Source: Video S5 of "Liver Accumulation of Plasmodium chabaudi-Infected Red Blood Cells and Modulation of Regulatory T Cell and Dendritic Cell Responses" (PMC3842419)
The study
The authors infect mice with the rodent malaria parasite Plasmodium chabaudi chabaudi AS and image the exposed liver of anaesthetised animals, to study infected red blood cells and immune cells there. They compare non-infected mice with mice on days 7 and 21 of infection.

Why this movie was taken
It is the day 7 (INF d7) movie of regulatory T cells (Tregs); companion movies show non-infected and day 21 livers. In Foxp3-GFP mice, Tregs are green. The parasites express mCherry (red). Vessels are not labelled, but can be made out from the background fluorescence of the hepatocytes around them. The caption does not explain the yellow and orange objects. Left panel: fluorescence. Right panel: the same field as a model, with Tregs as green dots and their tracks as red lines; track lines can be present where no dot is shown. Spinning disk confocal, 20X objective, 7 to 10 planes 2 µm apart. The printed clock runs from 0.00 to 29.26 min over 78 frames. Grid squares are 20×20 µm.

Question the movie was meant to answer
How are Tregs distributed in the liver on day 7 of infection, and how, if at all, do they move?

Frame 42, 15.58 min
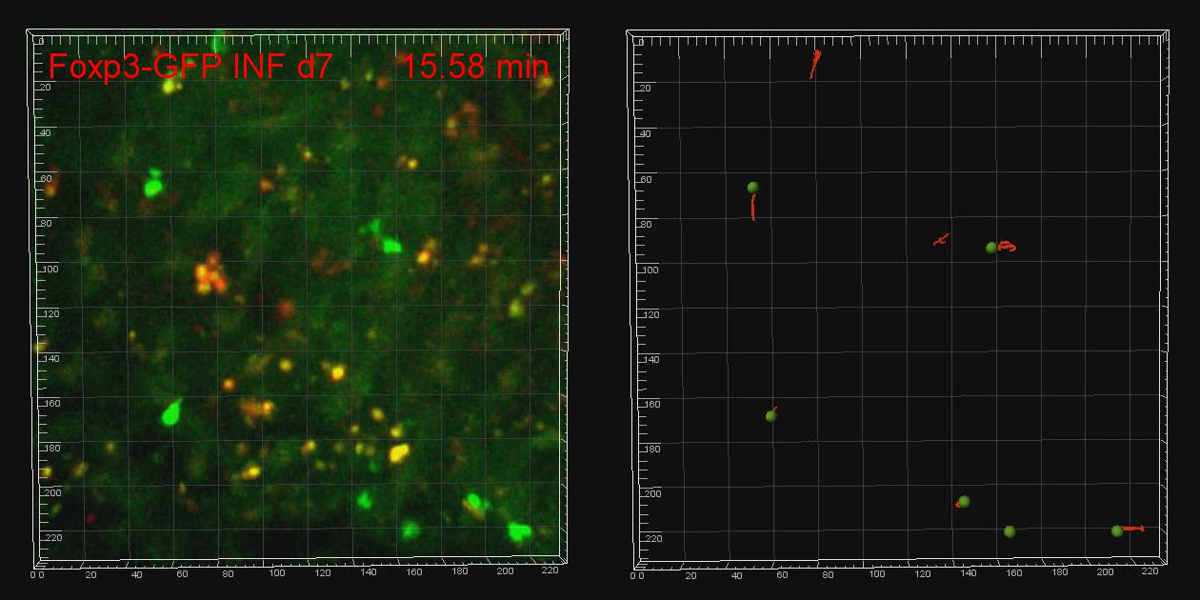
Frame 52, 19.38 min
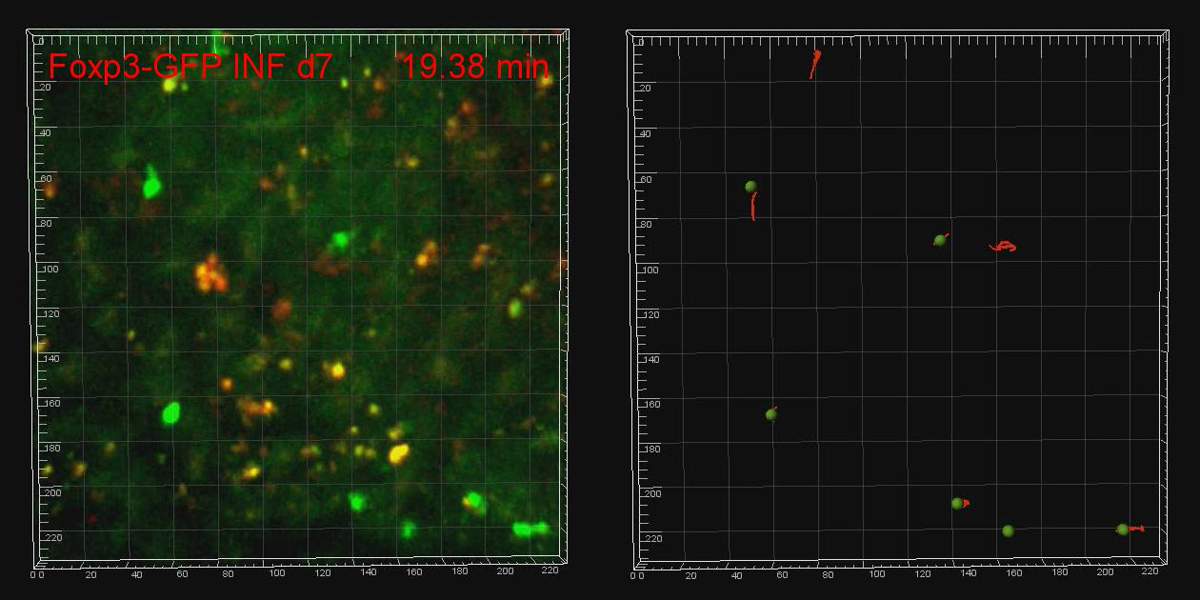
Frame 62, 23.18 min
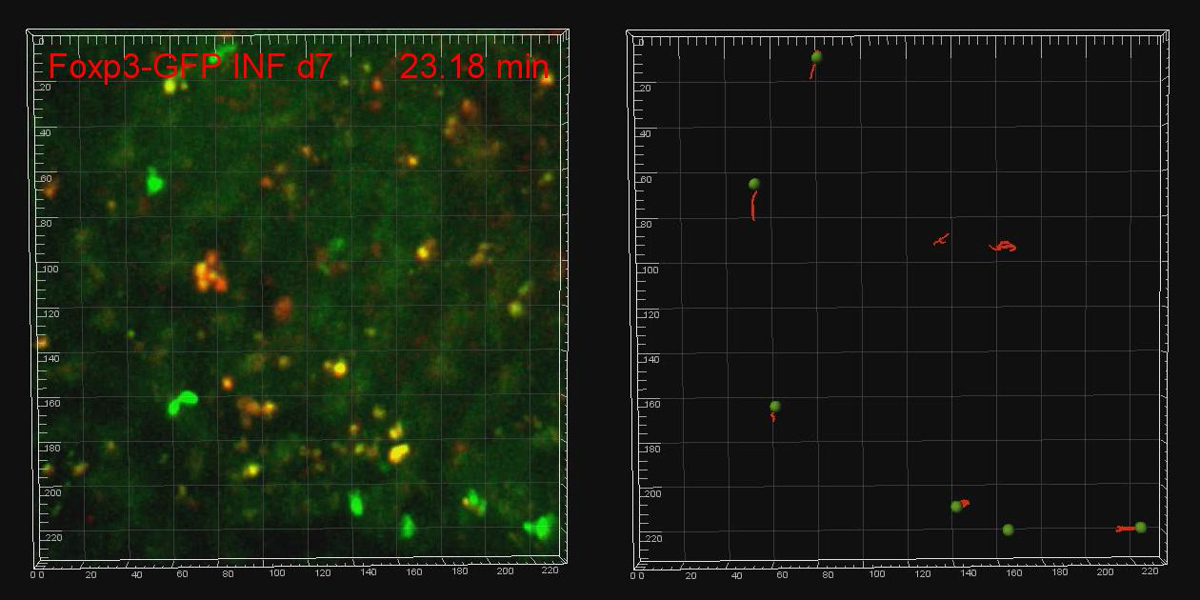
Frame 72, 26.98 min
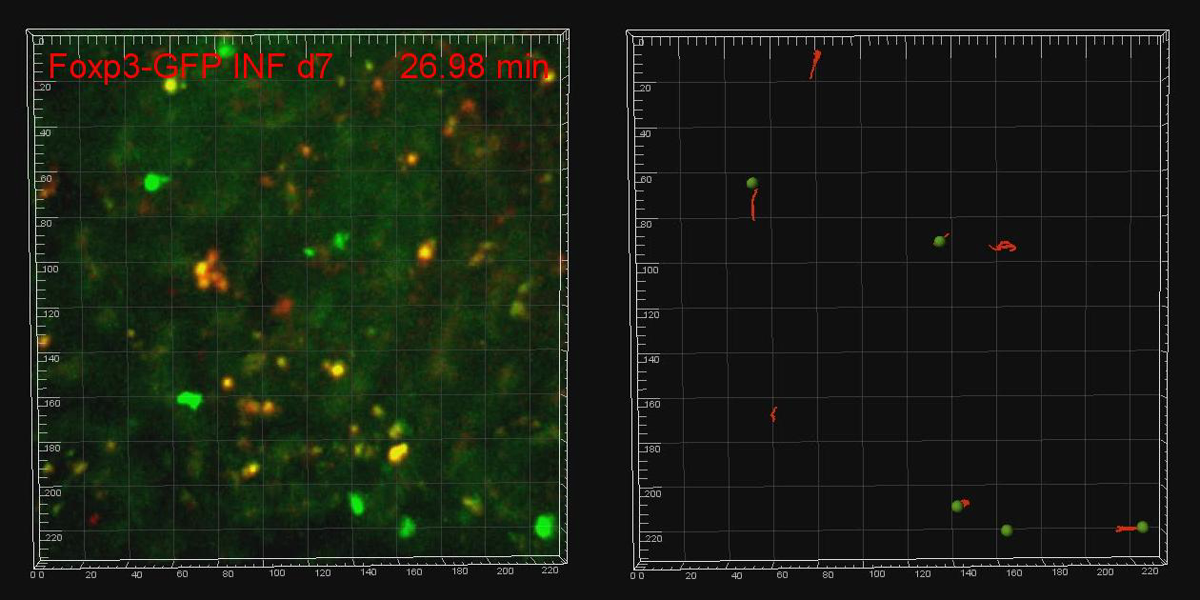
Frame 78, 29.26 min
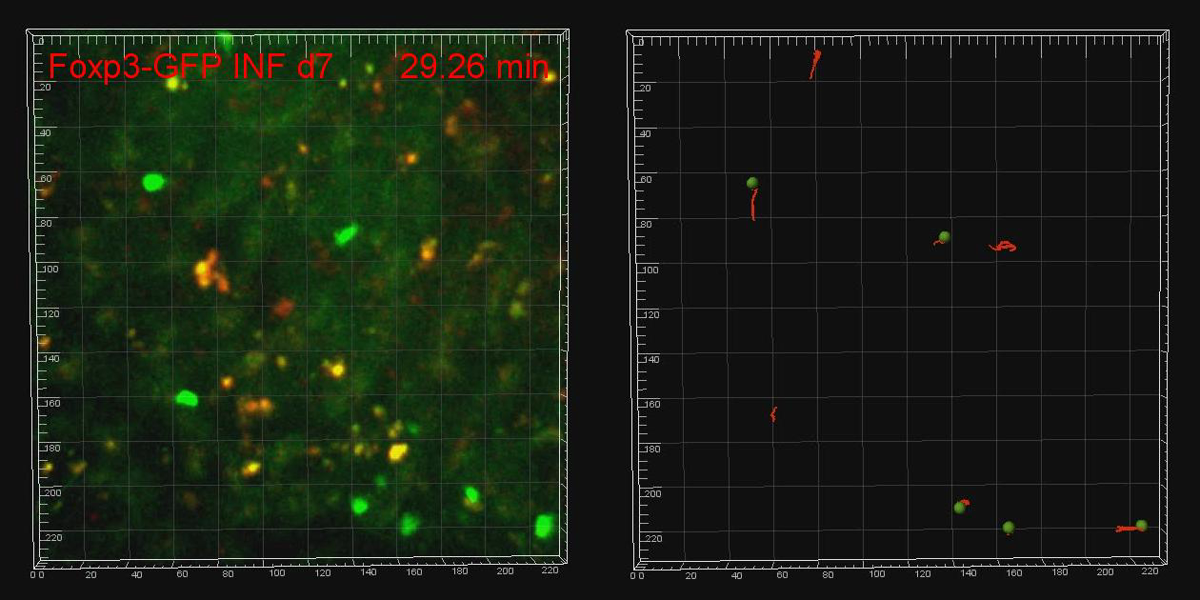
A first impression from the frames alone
A Treg transfers its bulk through a waist that stays fixed in the tissue, as if squeezing through a pore. Seen: an arm with a rounded knob appears by frame 47 and recoils by frames 51-52. It re-forms by frame 56, and the cell becomes a dumbbell. From frames 56 to 67 the far lobe swells and the near lobe shrinks while the narrow waist stays at nearly the same place relative to nearby yellow-orange objects. By frame 69 the cell is compact on the far side. Established knowledge: T cells crossing a narrow gap form an hourglass shape, with passage of the nucleus often limiting. Inference: this may be passage through a fixed constriction, such as a sinusoid branch, an endothelial gap toward the space of Disse, or a pinch between hepatocytes, rather than free crawling. The model loses its dot during this step, so track statistics would miss it. The notes describe the arm filling but not the fixed waist.

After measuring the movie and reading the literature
T cell pours through a nearly fixed waist
In an infected mouse liver, one regulatory T cell pushes out an arm from about the same spot four times, pulls it back three times, and on the fourth moves its whole body through a narrow waist that hardly shifts in the tissue; whether a real gap in the tissue causes this is untested.

In one regulatory T cell, in one day 7 liver movie, the body passes through a waist that hardly moves. The cause is untested: there is no vessel label, nuclear label or z-stack; my background map showed no wall or gap; and I did not run the same waist track on a freely crawling Treg.

What is seen. Four protrusions leave the cell at about the same place: thin buds at frames 28-31 and 35-37, a knobbed arm at 45-50, and the arm that succeeds from 53. The first three are withdrawn. From 55 to 67 the cell is a dumbbell, and by 69 it is compact on the far side, having moved 10 um. A neck could be measured in two of the four protrusions.

During the passage the waist position has an SD of about 0.24 um, with or without a similar result when frames are not registered (0.18 and 0.30). The front before passage and the rear after it rest at about the same line, 8.3 um along my path. This favours a constriction in the tissue.

What speaks against it. The far lobe is as still as the waist, and waist y follows the near lobe (r=0.74), so a ring made by the cell between two adherent lobes would look much the same. The waist of the failed attempt lay about 1 um away, four times the SD. The cell rounded up away from the line around frames 10-13. The waist widened from 1-2 to about 4 um. Transfer was stepwise and partly reversed (far share 0.62 at frame 63, 0.51 at 66) before the near side emptied in about two frames. Projected area rose during the dumbbell stage, so it is conserved only in the sense that before and after match.

I put a tissue constriction at about 60%, most simply a tight place in a sinusoid; crossing endothelium or entering between hepatocytes is about 25 of those points; a ring made by the cell is about 30%.

It was seen in 0 of 2 other Treg movies, where cells are too few for a comparison. A second d7 object shows a knob without transfer, and may be two cells.

The paper passages I read report patrolling and track length only. Figure 2A prints this cell with its arm out, uncommented. The model drops the cell at frame 63. Amoeboid T cell patrol of liver sinusoids (PMC3743839), probing through sinusoidal endothelium (PMC7527534) and squeezing through endothelial gaps (PMC6581778) are known. What is left is one well-resolved instance in a Treg.

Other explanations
1. Contraction ring made by the cell itself, looking fixed because both lobes adhere: about 30%. For: far lobe as still as the waist, waist y follows near-lobe y (r=0.74), site shifts 1 um between attempts. Against: protrusions leave from about the same place after full retraction, and the rear later rests there.
2. Crossing the endothelium, or entering between hepatocytes: about 25%. For: dumbbell, repeated probing, abrupt end; perivascular infiltration at day 7 (Fig S2). Against: no vessel label; a tight sinusoid predicts the same shapes; transferred CD8 T cells in P. yoelii-infected livers were not seen to extravasate (PMC3743839).
3. Projection effect in a z-projected stack: about 8%. For: no z data; neck dim at 56-59; projected area rises from 46-62 to 71 um2 in the dumbbell stage. Against: similar brightness of lobes, continuous widening.
4. Two cells, drift or spliced frames: about 2%. Against: arm grows from the body, similar area before and after, drift <=2 px, no frame jumps.
A late nucleus could explain the fast end, untested.

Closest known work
Nearest, opened by passages: PMC3743839, CD8 T cells of immunised mice patrolling liver sinusoids with amoeboid shape, leading edge and trailing pseudopod. Same: organ, intravital imaging, Plasmodium setting, shape changes. Differs: CD8 cells, sporozoite or liver stage, no near-fixed waist in the passages read.
PMC7527534 (review, opened by passages): effector T cells crawl in sinusoids, send protrusions through fenestrated endothelium and finally extravasate.
PMC6581778 (opened by passages): lymphocytes squeeze through endothelial gaps in lymph node venules in vivo.
PMC5321563 (opened by passages): lymphocytes crawl inside and between human liver sinusoidal endothelial cells in vitro.
PMC6016742: tried, not in the open collection; its title concerns Treg transmigration across human hepatic sinusoidal endothelium.
PMC4796365: not opened (abstract).
Left as new: only this one recorded instance in a Foxp3+ cell, with repeated protrusion and a partial slip back.

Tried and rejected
Background green with cells masked, to find a wall or lumen at the waist: unreadable (blur, grid lines, few cell-free frames). Intensity on each side as mass: dropped because GFP is clipped near 250; area used. Field-wide neck search: flagged 6 places including this cell (15 frames), but mixes in adjacent cells and positions were not analysed as a moving-waist control. Neck search in the early buds: none resolved. First zoom missed the cell. Nuclear or cytosolic GFP not resolved: Methods say Foxp3-KI gfp/gfp.

